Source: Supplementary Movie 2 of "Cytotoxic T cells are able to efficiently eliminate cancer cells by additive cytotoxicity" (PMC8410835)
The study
The authors co-culture activated mouse OT1 cytotoxic T lymphocytes (CTL), which recognise an ovalbumin (OVA) peptide, with tumour cells presenting that peptide in 3D collagen, and use live reporters in the tumour cells to ask what individual CTL contacts do to them.

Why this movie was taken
It illustrates the calcium reporter. B16F10/OVA mouse melanoma cells express the calcium sensor GCaMP6s, shown in a Fire colour scale (dark blue/purple low, through red and orange, to yellow/white high); the authors use calcium entry as a proxy for perforin pores in the target cell membrane. OT1 CTL are green, over a grey transmitted-light image. Two parts play one after the other: part 1, field 60 x 55 µm; part 2, another recording, field 60 x 45 µm. A white outline marks the labelled B16F10/OVA cell in the first frame. Clock in h:min:s, possibly restarting for part 2; the methods give 8–12 s between frames for this reporter. Scale bar 10 µm.

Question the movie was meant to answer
Does calcium in the target cell change during CTL contact, when, where and how often, and what becomes of the target cell?

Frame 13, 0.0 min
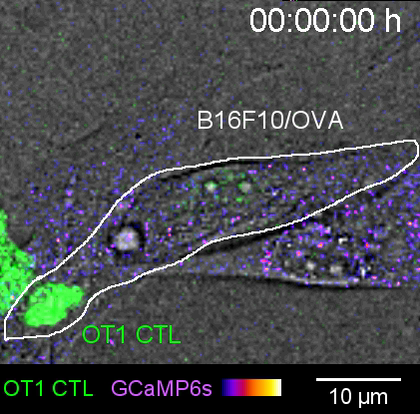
An OT1 cytotoxic T cell has reached one end of an elongated B16F10/OVA melanoma cell, and the melanoma cell is still at rest. The CTL body overlaps the narrow tip inside the outline, and a second CTL lies just beside it; a still frame cannot show whether either has formed a mature synapse. From other work, an OT1 receptor that recognises OVA peptide on MHC class I makes the CTL turn its lytic granules toward the contact and release perforin and granzymes. Perforin pores let granzymes reach the cytosol, where they can trigger apoptosis, and let calcium run down its steep gradient from outside. The same calcium can start membrane repair, so a hit need not be lethal.

GCaMP6s reports cytosolic calcium, so a pore should appear as an abrupt rise, possibly starting at the contact. Store release or other channels could also raise it, so timing and place matter.

At present GCaMP6s gives only sparse, low speckle along the melanoma cell, no higher beside the CTL than elsewhere, which fits resting calcium and no detectable pore. The cell remains stretched out and unblebbed. An adjacent, unoutlined cell, probably another melanoma cell, has similarly low signal and can serve as an internal comparison.

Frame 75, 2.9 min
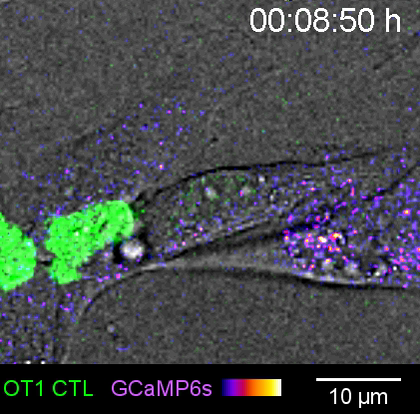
Over almost nine minutes on the clock, the CTLs have searched the melanoma cell's end without a detectable pore forming. One CTL spread along the narrow tip, swung out beside it and rounded up by about five minutes, then flattened back against the tumour cell. By 8:50 an elongated CTL presses on the cell body beside the large vesicle, which is slightly displaced. Such crawling and reshaping, driven by actin, suggests the CTL is still sampling antigen or making brief contacts; close packing makes it uncertain which of the CTLs advanced.

The outlined cell's GCaMP6s stays low and scattered in every 10-second frame, with no rise at the contact, and it does not bleb. Contact alone is therefore not enough for a calcium rise; one lasting tens of seconds would have been seen.

The neighbouring cell is modestly brighter from about 8:00 to 8:50, in its body over 20 µm from the visible CTLs. This could be store release or the start of a wider rise; its thin process runs close to the CTL, so a hit there cannot be excluded.

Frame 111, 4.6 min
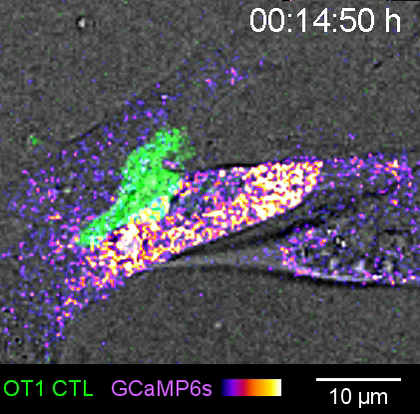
The melanoma cell has now undergone an abrupt, cell-wide calcium rise, the first event here that fits a perforin hit. One CTL stays pressed against its end for six minutes while the second leaves view; the attached CTL swings its leading lobe to the tumour cell's shoulder. GCaMP6s is still near rest at 14:40, yet ten seconds later it is intense along the contact and through the cell body to about 15 µm away. It also rises, more weakly, in the thin sheet beyond the thick body, so that sheet is probably part of the same cell. A dimmer oval near the CTL is probably the nucleus.

Membrane pores would let calcium flood in and spread, perhaps amplified by store release. Filling the cell within ten seconds leaves the starting point unresolved, and other calcium channels remain possible. The uncontacted neighbour's interior stays low, arguing against a shared stimulus; only its rim brightens weakly, in step with the target, which may be target cytoplasm or stray glow. Its earlier brightening had faded, so it was not the start of a wider rise.

The long delay suggests the CTL needed sustained engagement before secreting. The target keeps its shape without blebbing, so damage may still be reparable.

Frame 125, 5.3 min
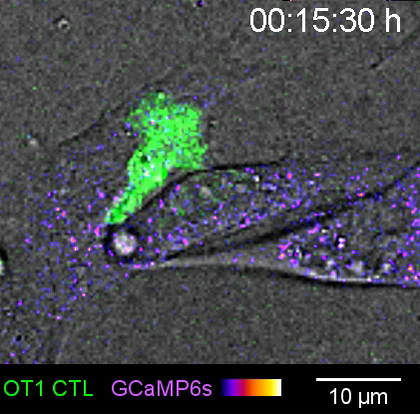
The melanoma cell has cleared its calcium load: the rise was a transient lasting only 40-50 seconds in all. GCaMP6s falls first in the cytoplasm beside the CTL, lingers through 15:20 in the cell body beyond the nucleus, and is near resting everywhere by 15:30. The thin adjoining sheet peaks at 15:00, ten seconds after the thick body, and clears with it, as if calcium spread into an extension of the same cell. A persistent pore should keep the contact side highest, so this order suggests that entry had stopped, probably through membrane repair, while calcium pumps and stores removed the rest. In other work with OT1 CTLs, ESCRT repair proteins gather at the contact after perforin secretion (PMC9288431). A brief channel opening or store release could decay similarly. A slight focus shift may exaggerate the drop.

The CTL stays attached along the target's edge while its upper lobe broadens away from it, so calcium recovery did not require detachment. The target remains elongated and unblebbed, with nucleolus-like bodies now supporting the oval as its nucleus. It has survived so far, although any granzyme delivered could act later.

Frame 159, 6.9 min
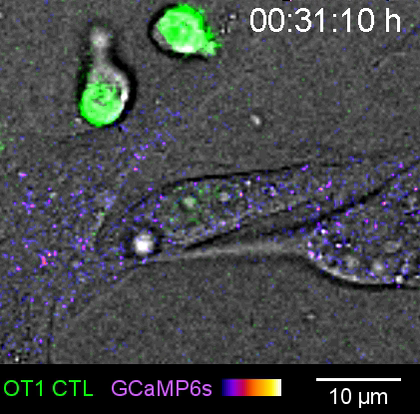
The melanoma cell has survived its calcium transient by about 16 minutes and is still near resting calcium. After the hit, the CTL withdraws its narrow tail from the target's end and by 17:20 sits just beyond the thick cell body. It then reverses, reaches back at 18:20, packs against the target's shoulder by 20:10 and stays there until 27:30, leaving by 29:20. GCaMP6s stays low throughout this renewed engagement, so recontact did not produce a second detectable pore. From 20:10 frames come only every 1 minute 50 seconds, so an event as brief as the first could be missed.

By 31:10 two CTLs lie off the cell body. The one with a narrow, uropod-like tail pointing away from the tumour cell is probably the CTL that made the hit, since the other entered from farther away; it may be approaching again. Faint GCaMP6s beyond the thick body marks the thin sheet that rose with the target, so full detachment is uncertain.

The target keeps its elongated shape, nucleus and nucleoli without blebbing, consistent with a repaired, sublethal hit; delayed apoptosis remains possible.

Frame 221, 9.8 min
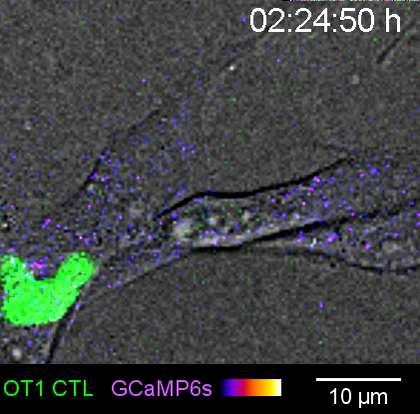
The melanoma cell is still alive about 130 minutes after its calcium transient, strengthening the case for a sublethal, recovered hit. Its GCaMP6s remains near rest, and it stays elongated with a visible nuclear region and no blebbing, though its body becomes slimmer. Its large vesicle shifts beside the nucleus, flattens and loses its round outline, suggesting continued organelle remodelling. With a frame every 1 minute 50 seconds, another transient under a minute long could still be missed.

The labelled CTLs drift away after about 1:10. Hazy, out-of-focus cells then pass below the target, clearest from about 1:42; at least one is probably a CTL, because a hazy body settles over the thin sheet at about 2:10 and a labelled CTL is there by 2:15:40. By 2:24:50 that CTL curls over the sheet. Since the sheet rose with the target during the hit, this is probably renewed contact with the same cell. A few brighter GCaMP6s specks in the CTL's concavity do not exceed earlier flicker, so no new pore is evident.

The neighbour brightens near its process at about 49:30, more widely at 1:09:40 and locally again around 1:42-1:48, without visible CTL contact. These weaker rises probably reflect intrinsic calcium signalling, so only a strong, cell-wide rise during contact is persuasive evidence of perforin.

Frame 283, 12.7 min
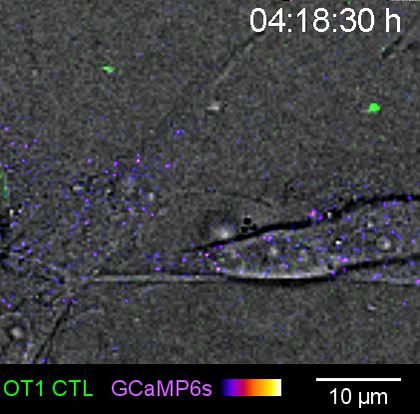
The melanoma cell is alive and moving about four hours after its calcium transient, so delayed killing by that hit now looks unlikely. Its nucleus and nucleoli stay visible, and its body shifts about 5 µm away from the thin tumour-cell sheet. The connection behind it narrows to a straight, taut process, as expected of a migrating cell retracting its rear.

CTLs still engage it at length. One crosses its rear at 2:28:30, lies along the nuclear region at 2:30, then stays rounded at the flank from about 2:34 to 2:56. A CTL spans the rear again at 2:59:40, and one with a tail pointing away meets the narrow end at 3:40:00. During the flank contact GCaMP6s brightens weakly beyond the nucleus at 2:48:40, for one frame and far below the first transient. No strong, cell-wide rise is seen, so these contacts were probably non-lytic, although frames 1 minute 50 seconds apart could miss a 40-50-second transient.

A smooth, GCaMP6s-poor arc borders the nuclear region from about 3:10. It could be a thin lamella or a membrane swelling, but neither shrinkage nor fragmentation follows.

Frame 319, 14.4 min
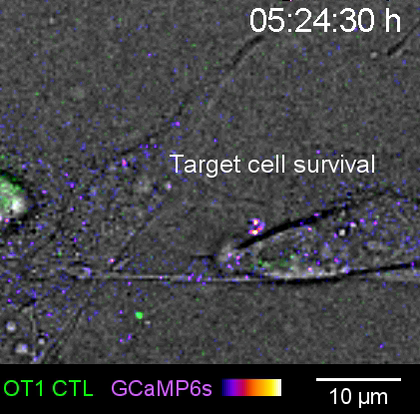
The melanoma cell is still alive more than five hours after its calcium transient, which the authors' "Target cell survival" label confirms; the hit was sublethal over this window. The cell body keeps its volume and smooth outline while its blunt rear draws in by about 4 µm. The straight process remains, so the cell is probably still retracting its rear rather than shrinking through apoptosis.

Its calcium is not quite silent. GCaMP6s brightens locally just beyond the nucleus at 4:24:00 and 4:36:50, then strongly in the retracting rear at 4:44:10, and each rise has faded or gone in the next frame, 1 minute 50 seconds later. No CTL is seen touching either place. These confined rises probably reflect intrinsic signalling, perhaps linked to rear retraction, although an unseen CTL cannot be excluded.

A CTL appears over the thin tumour-cell sheet and stays for most of the hour, yet the sheet shows no broad calcium rise, again suggesting contact without a detectable hit.

A micron-sized GCaMP6s spot persists on the target's outer edge from about 4:29:30. It may be a shed membrane vesicle or attached debris. Weak specks over the nucleus in the CTL display channel are probably the tumour cell's own H2B-mCherry, which shares it.

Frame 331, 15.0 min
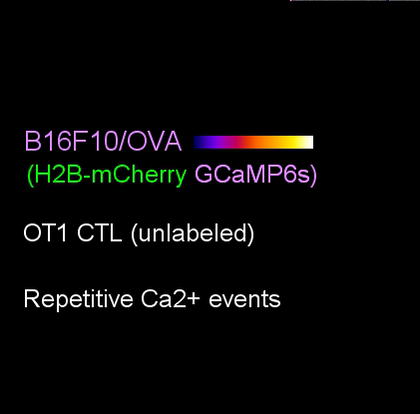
No cells are visible here: the first recording has ended with its melanoma cell alive at 5:24:30, and a title card introduces a different one. Nothing about the first cell's later fate can be read from this point on.

The card changes how the next cells must be read. As in the first recording, the tumour cells carry H2B-mCherry, a histone fusion that marks chromatin, alongside GCaMP6s. There, dsRed2-labelled CTLs shared its display channel and far outshone the faint nuclei. The OT1 CTLs are now unlabelled and must be recognised in transmitted light by shape and movement, so that channel means tumour nucleus alone, and nuclear condensation or fragmentation, a sign of apoptosis, can be followed directly.

The authors announce "Repetitive Ca2+ events". If these are perforin hits, each rise should accompany CTL contact, and a return to rest between them would suggest resealing. Repeated hits could add up to lethal damage, but repeated store release could also give such a series, and the card does not state the outcome.

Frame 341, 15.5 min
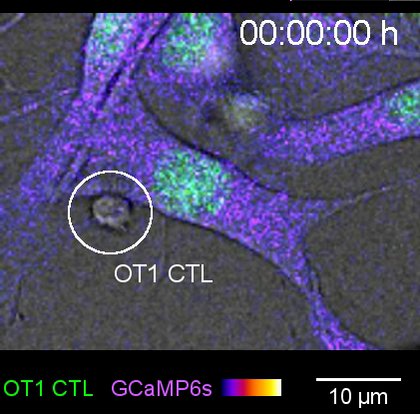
A second melanoma cell, at resting calcium, now has an OT1 CTL against its flank, before any detectable hit. The circled CTL is a compact, rounded body about 5 µm across, nestled at the tumour cell's lower edge only a few micrometres from the nucleus. Its round shape may mean it has just arrived or is cut by the focal plane; one frame cannot show whether it has formed a synapse.

GCaMP6s is low throughout the target's cytoplasm and no higher beside the CTL, so no open perforin pore is evident. The target is spread, with a long process and no blebs, and H2B-mCherry fills a smooth, oval, uncondensed nucleus: a healthy starting point. The circled CTL lacks that signal, which confirms the title card over the leftover legend.

Nearby nucleated tumour cells are also near rest and can serve as comparisons. A small rounded body between them could be another CTL or debris. The clock has restarted at zero.

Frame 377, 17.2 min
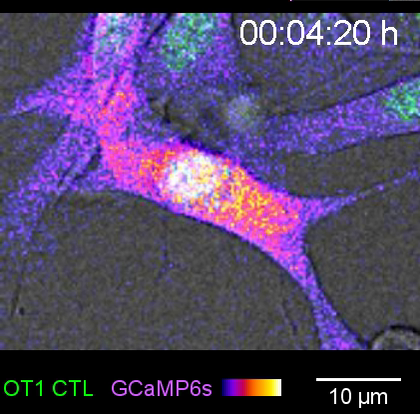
The second melanoma cell now has its first abrupt, cell-wide calcium rise, about three minutes after a CTL moved onto it. The circled CTL elongates toward the target by 0:50, slides over or beneath its cytoplasm from about 1:00 as a faint textured disc beside the nucleus, and emerges at the opposite shoulder by 3:20. It covers roughly 16 µm and never fully leaves the target. A different, out-of-focus rounded cell arrives at that shoulder by 1:30 and reaches the edge of the nucleus, where pale signal then persists, so a second CTL may already be present.

GCaMP6s stays low at 4:00 but is high through the cell body at 4:10, which fits perforin pores opening. The delay agrees with mouse CTLs on stimulating glass, which release perforin about 200 seconds after clearing actin from the synapse (PMC9813862). The cell fills within ten seconds, so the entry point is unresolved, and store release remains possible.

Most neighbouring cytoplasm stays low; a process beside the target brightens modestly at 3:10-3:20, then fades. The target is unblebbed. Overlapping signals whiten its nucleus, so this is not evidence of chromatin condensation.

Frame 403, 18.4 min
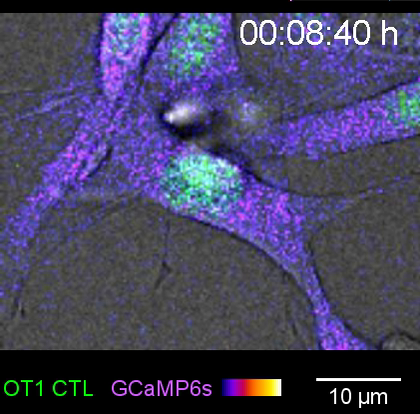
The second melanoma cell now goes through a train of calcium rises and clears the train each time only partly until the end, as expected if serial perforin hits arrive faster than they can be resolved. The first rise has mostly fallen by 5:00; new peaks follow at 5:10-5:20, 6:00 and 7:00, making four in three minutes. GCaMP6s drops to intermediate levels at 5:50 and 6:50 and is near rest only by about 8:20.

At 5:10 the rise is still incomplete: calcium is high around the nucleus and on the side toward the CTL, while the far cytoplasm is low until 5:20. This fits entry near the contact followed by spread, although perinuclear stores would look similar. The other peaks are already cell-wide when sampled.

The CTL stays at the shoulder beside the nucleus, rounded at 5:00, flattened at 5:50-6:10 and rounded again from 7:20, becoming a bright refractile body by 7:50 as calcium falls.

The upper arm beyond the contact rises and falls with the cell body, so it probably belongs to the target. Other neighbours do not follow, though intrinsic store oscillations remain possible. The target keeps its shape, and H2B-mCherry still fills a smooth oval nucleus, so no apoptosis is evident yet.

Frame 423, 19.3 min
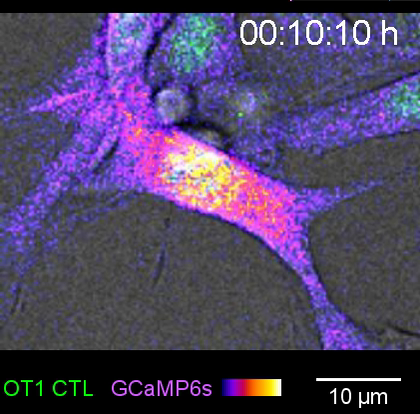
The melanoma cell takes another cell-wide calcium surge, its fifth, now with a second CTL on its flank, so hits may be accumulating from more than one killer. The authors' circled "2nd OT1 CTL" emerges beside the nucleus as a hazy shape by 9:00, is distinct at 9:10 and flattens along the target's edge by 9:40. GCaMP6s is still near rest at 9:50 but intense at 10:00, so the rise began within ten seconds, less than a minute after this CTL became distinct. In other work, mouse CTLs took about 200 seconds from actin clearance to perforin release (PMC9813862), so either the second CTL fired unusually fast, or had been engaged out of focus, or the first one fired. That first CTL, the rounded body, still abuts the shoulder, and which one acted is uncertain.

Calcium is high on both sides of the nucleus and weaker toward the tips, consistent with entry near the CTLs, although cell thickness and nuclear marker overlap could contribute. By 10:10 it is already falling. Neighbouring cell bodies stay low; store release remains possible. The target is unblebbed, and its nucleus was still a smooth oval at 9:50.

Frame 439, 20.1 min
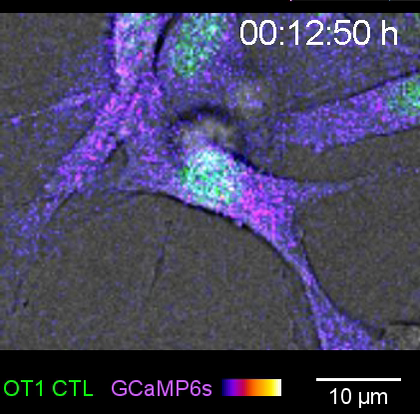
The melanoma cell clears its fifth calcium surge and is then struck by a sixth of similar strength, so brief pore opening followed by resealing remains the best reading. GCaMP6s drops sharply between 10:10 and 10:40 and is near rest at 11:30; at 11:40 it is intense through the whole cell body, then falls quickly and is mostly down by 12:30. At its first sampled point the sixth rise is strong on both sides of the nucleus, so its entry site is unresolved. Calcium lingers longest in the cytoplasm beyond the nucleus, away from the CTLs, as expected if entry stopped early; store release could contribute.

The probable first CTL is still active: it elongates from a round body and flattens toward the second CTL by 11:30, just before the rise, and by 12:20 two bodies appear crowded beside the nucleus. Who delivered this hit remains unclear.

The H2B-mCherry nucleus remains one unfragmented oval, though it looks slightly smaller at 12:50, and the body seems slimmer. CTL overlap or a focus change could explain this; there is no clear apoptosis yet.

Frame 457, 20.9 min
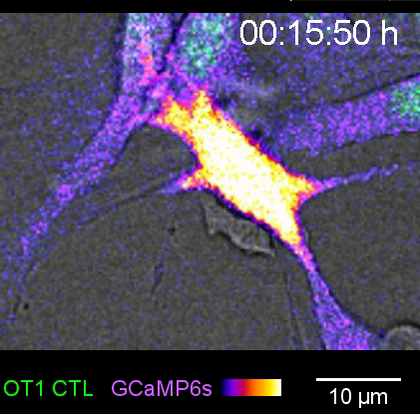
The melanoma cell takes two more short calcium rises, then a surge of a different kind as a CTL spreads on its opposite flank. The seventh rise appears at 13:10 and is near rest by 13:50. The eighth, at 14:00, is smaller and stays around the nucleus and the CTL-facing shoulder, with the far cytoplasm near rest, and is gone in about twenty seconds.

An unlabelled, rounded cell emerges at the lower flank from 13:30 while one CTL is still visible at the shoulder. It could be a third CTL, or one of the two crowded CTLs that crossed the target, as the first did earlier. It extends a narrow tip to the target by 15:30 and flattens along it by 15:40-15:50.

From 15:10 GCaMP6s climbs over about forty seconds to saturation at 15:50, whereas earlier rises jumped within ten or twenty seconds. The early climb is diffuse rather than centred on the new contact, so slower or accumulating entry, the shoulder CTL or store release may contribute.

The target also draws in, its edges turning concave from 15:20, perhaps through calcium-driven actomyosin contraction. The lower diagonal arm stays low, so it probably belongs to a neighbour. H2B-mCherry was still a smooth oval at 15:20; saturation now masks it, so death cannot be judged.

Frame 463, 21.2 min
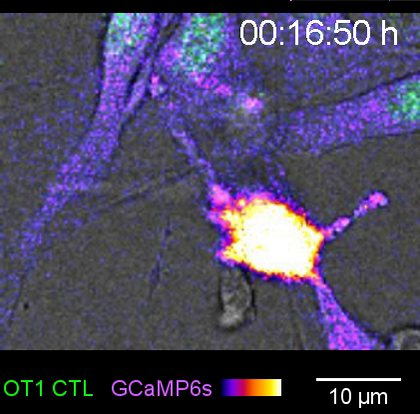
The melanoma cell now collapses into a compact body while its calcium stays high, the first surge here with a drastic shape response and a possible start of death. GCaMP6s remains saturated in every 10-second sample, with no sign of clearing, so entry probably outpaces repair and pumping; thickening of the rounded cell may add to the brightness.

The target shortens from about 23 to 13 µm. Its upper end pulls free, mostly between 16:10 and 16:40, leaving thin strands, while the side process becomes beaded and retracts. This supports calcium-driven actomyosin contraction with loss of adhesion, although caspase-activated ROCK could also contribute.

The lower CTL rounds up, then elongates away from the target with its tip still close to it. A hazy body, perhaps the shoulder CTL, is left behind without ending the surge. Neighbours stay low. Rounding alone does not prove death: no clear blebs are seen, and saturation hides the nucleus.

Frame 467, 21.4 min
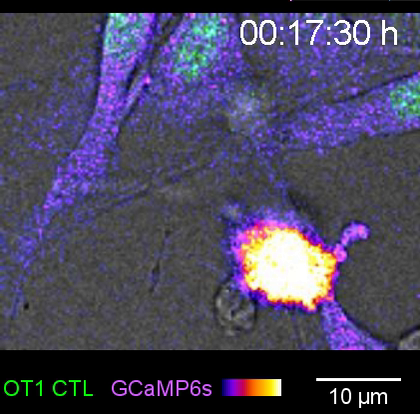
The melanoma cell keeps contracting under a calcium load it cannot clear: GCaMP6s has now been saturated in every sample from 15:50 to 17:30. Pores that stay open, or are renewed, remain the likeliest cause, although exhausted pumps or store release could also sustain it.

The cell loses its main upper anchor as the strand toward the upper arm recoils into the body, mostly by 17:10, and the body slides about 4 µm toward its remaining attachment below. A second, very faint strand still runs from its upper side toward the neighbours. The beaded side process shortens from about 9 to 5 µm and curls, suggesting lost tension and a failing cytoskeleton. A dimmer GCaMP6s rim widens on the released side; it could be thin cytoplasm, early membrane swelling or the start of clearing, but no discrete bleb is resolved.

The lower CTL, stretched at 16:50, rounds up with a ruffled far edge by 17:10 and still touches the target, so further hits are possible. Neighbours stay low. With the nucleus masked, death remains unproven.

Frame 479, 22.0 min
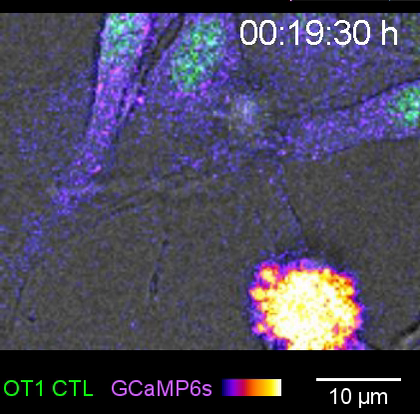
The melanoma cell now blebs over much of its surface, the strongest sign yet that this last calcium surge is lethal. Its edge turns knobbly around 18:10-18:30, and by 19:30 rounded, GCaMP6s-filled bulges about 1-2 µm wide ring the visible margin. In other cells, such bulges form when actomyosin pressure lifts membrane off a weakened cortex; calcium, caspase-activated ROCK or both could drive that here. The curled side process is absorbed by about 19:10.

GCaMP6s has stayed very high since 15:50, though the interior becomes slightly mottled, perhaps from modest clearing or early leakage. The lower CTL elongates, pulls away and leaves view by about 18:30, so blebbing continues without its visible contact. The target slides another 5-6 µm toward the low-calcium cytoplasm below, which may be a neighbour's rather than its own anchor. The faint upper strand persists.

Neighbours keep their shape; one neighbouring arm brightens modestly from 18:30 to 19:00, then fades, far below the target's load. Bleb-filling reporter argues against gross rupture, but with the nucleus masked, apoptosis is probable rather than proven.

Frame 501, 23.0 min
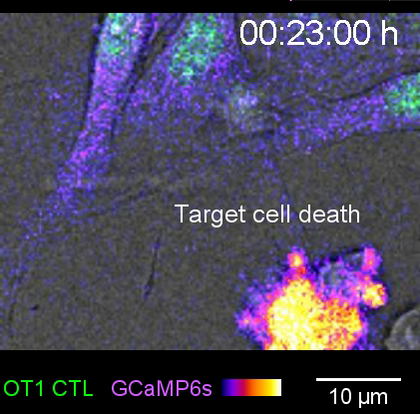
The melanoma cell is now dying and breaking up at its surface, and the authors label "Target cell death" at 23:00, about 19 minutes after its first calcium rise and nearly 8 after the last surge began. The small blebs of 19:30 partly smooth over by 20:40, then the shoulder deforms from 21:10 into a few larger lobes, two nearly pinched off by 23:00, as in apoptotic fragmentation.

A GCaMP6s-poor, refractile body appears within these lobes. It is probably a CTL pressing in, since a hazy shape arrives there at 20:20 and a dark-rimmed body shifts among the lobes by 22:40, but a swollen bleb that has lost reporter remains possible.

GCaMP6s slips from saturated to patchy, and some edge lobes dim strongly. Reporter leakage is more likely than recovery, although retained signal argues against complete lysis. With H2B-mCherry masked, the mode of death cannot be read from the nucleus.

The thin strand above the dying cell brightens briefly at 21:30-21:40, just as the shoulder deforms; it may be a neighbour's process or the target's own fibre. Neighbouring cell bodies keep low calcium and oval nuclei. One transient was survived in the first cell, whereas repeated surges preceded death here, suggesting additive damage, though two cells cannot prove it.

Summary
OT1 CTLs recognise OVA peptide on melanoma cells and release perforin and granzymes. Perforin pores admit calcium, which can trigger membrane repair, including ESCRT recruitment at the contact (PMC9288431), while granzymes can start apoptosis.

The first melanoma cell was probed for almost 15 minutes before one cell-wide GCaMP6s rise, between 14:40 and 14:50. It was near rest by 15:30, probably after pore resealing and calcium pumping. Despite later CTL contacts, one lasting over 20 minutes, the cell kept its nucleus, shifted position and was alive at 5:24:30.

The second cell had eight short rises, at 4:10, 5:10, 6:00, 7:00, 10:00, 11:40, 13:10 and 14:00; the first four ran together with partial recovery, and the later ones fell to near rest. A second CTL was distinct at 9:10, and a CTL, new or relocated, flattened on the opposite flank by 15:50. A ninth surge climbed from 15:10, saturated GCaMP6s by 15:50 and did not clear: the cell contracted and lost attachments from 16:10, blebbed from about 18:10, and was breaking into lobes when labelled dead at 23:00. Neighbouring cells survived.

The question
The movie answers most of this. Target calcium clearly changes during CTL contact: once in the first cell (14:50) and nine times in the second (4:10 to 15:10), counted at 10-second spacing. Most rises are already cell-wide when first sampled. Two are not: at 5:10 and 14:00 calcium is highest around the nucleus and toward the shoulder CTL, which hints at entry there without proving it. The first cell recovers (15:30) and survives (5:24:30), although frames 1 minute 50 seconds apart after 20:10 could hide another brief transient. The second recovers partly or fully after eight rises, then contracts, blebs and dies (15:50 to 23:00). Perforin is inferred from timing. With H2B-mCherry masked, nuclear condensation is not seen, though the authors' description calls the outcome apoptosis. Two cells suggest, but cannot establish, that repeated hits add up.

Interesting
First, the ninth surge differed from the start: it built up over about forty seconds instead of jumping within ten or twenty, and it never cleared. Repair may have been exhausted, or entry may have been larger or of another kind; I am moderately confident that clearance failed, but not why. Imaging an ESCRT-III repair reporter and dye entry alongside calcium, or giving graded perforin pulses, could separate these.

Second, the target contracted about two minutes before obvious blebbing, and blebbing continued after the lower CTL left view. Calcium may drive actomyosin contraction before caspases act. The order is clear, the mechanism a guess; caspase, ROCK and myosin light-chain kinase inhibitors would test it.

Third, calcium also rose without visible CTL contact: weakly in the first cell's neighbour (49:30, 1:09:40, around 1:42-1:48), and locally in the surviving target itself (4:24:00, 4:36:50, and its rear at 4:44:10). Melanoma cells probably fire intrinsic, confined calcium signals, so a rise alone is not proof of a pore. Confidence is moderate, because CTLs could be out of focus. Perforin-deficient CTLs, calcium-free medium and store depletion would distinguish the sources.

